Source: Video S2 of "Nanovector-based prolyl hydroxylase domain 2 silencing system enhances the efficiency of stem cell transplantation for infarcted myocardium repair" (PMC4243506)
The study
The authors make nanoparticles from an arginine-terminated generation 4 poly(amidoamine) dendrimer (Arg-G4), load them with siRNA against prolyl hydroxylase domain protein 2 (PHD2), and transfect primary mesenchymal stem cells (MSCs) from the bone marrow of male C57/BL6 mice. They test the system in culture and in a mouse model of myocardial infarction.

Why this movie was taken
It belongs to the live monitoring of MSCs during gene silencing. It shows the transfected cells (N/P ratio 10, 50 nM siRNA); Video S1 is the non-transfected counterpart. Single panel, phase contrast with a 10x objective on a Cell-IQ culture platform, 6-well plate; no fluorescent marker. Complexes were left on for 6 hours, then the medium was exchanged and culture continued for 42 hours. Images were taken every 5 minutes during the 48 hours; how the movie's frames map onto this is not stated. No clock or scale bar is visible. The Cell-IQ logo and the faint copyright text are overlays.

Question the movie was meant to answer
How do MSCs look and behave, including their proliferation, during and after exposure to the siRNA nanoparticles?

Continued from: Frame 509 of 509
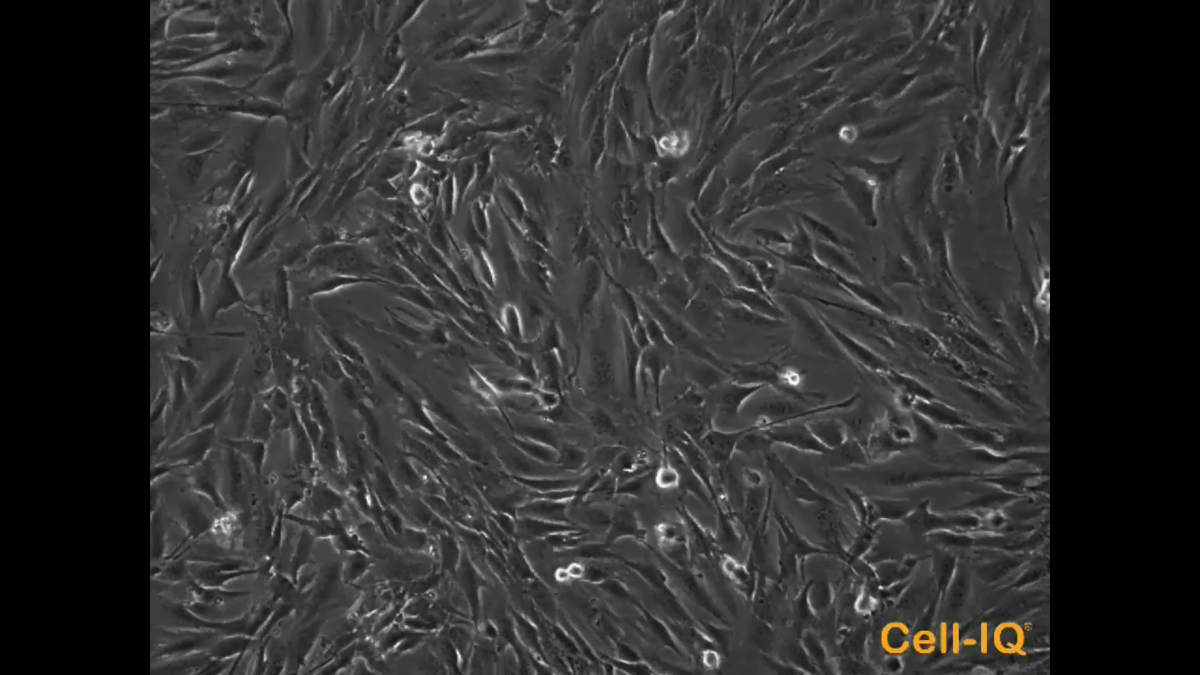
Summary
Bone marrow MSCs grip the substrate, crawl by protrusion and tail retraction, and loosen adhesions to round up for mitosis; daughters then rebuild adhesions and polarity. At frame 1 the cells were subconfluent, spread and spindle-shaped or multipolar. At least ten divisions were visible by frame 65. By frames 131–237 they continued alongside retraction, lobed clumps and round cells that dimmed without respreading, which suggests stress and some death. The area showing cell texture stayed near 43–47% until about frame 180, so new daughters were roughly offset by cells that had retracted or been lost. From frames 237–397, repeated divisions and migration filled bare substrate, and several suspect cells respread. By frames 427–509, crowded spindles formed aligned streams, probably by contact guidance, and a nearly continuous sheet (about 86% textured area), while individual cells still became granular or lobed.

The file holds only 143 distinct images, each repeated for three or four frames. If they span the 48 hours evenly they are about 20 minutes apart; frames 65, 237, 333, 451 and 509 then fall near 6, 22, 31, 42 and 47 hours, and the exposure would be roughly frames 1–65. A cell going from ball to respread daughters in about three images would take about an hour, plausible for mitosis; five minutes per image would make it implausibly fast. The mapping is still an inference.

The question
Transfected MSCs stay mostly adherent, motile and proliferative: complete divisions recur throughout, and the population grows from scattered cells to near confluence, although migration into the field could contribute. If the timing above holds, division continues during exposure, and rounding, retraction and death are most conspicuous afterwards, around frames 131–237, without a population-wide collapse. In the non-transfected movie, textured area rises steadily from about 31% to 50% by frames 172–214 and then follows nearly the same curve to about 86%. The early plateau in the transfected field could therefore reflect a transient cost of transfection, but there is one field of each, they start at different densities, and texture is only a proxy for cell area. Division and death rates remain uncompared, and phase contrast shows neither uptake nor PHD2 knockdown.

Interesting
1. Retracted, lobed cells often recover. A right-hand clump released a migrating cell and then spindles (frames 205–262), a tailed clump gave way to spindles (237–263), and a lobed column released a dividing cell (347–369). Some of this lobing is probably overlapping mitoses rather than blebbing; I am confident of the right-hand case, less so of identities in crowded places. Track single cells with annexin V, a caspase-3/7 reporter and H2B.

2. Very broad cells can divide, not always normally. One completed a two-way division around frames 458–477; another large sphere cleaved into three lobes (369–383), of which two stayed round. Breadth alone therefore does not mean senescence. Mouse MSCs isolated in 20% oxygen are reported to be prone to chromosomal instability (PMC3141734), so polyploidy is plausible without any nanoparticle effect. Confident of the three lobes, not of their DNA content. Image H2B and tubulin, measure DNA content, and score the control.

3. Some rounded cells and daughters fail to respread. A sphere left from a division at frames 37–44 turned granular by frame 83; two right-edge neighbours stayed round and dimmed one after the other (frames 112–180); an upper-left pair was still unspread by 465. Sisters can also respread at different times, so one lingering sphere is not proof of death. Mitotic errors, arrest or poor readhesion could cause this. Compare fates in untreated, empty-dendrimer and scrambled-siRNA cultures, with paxillin and viability markers.

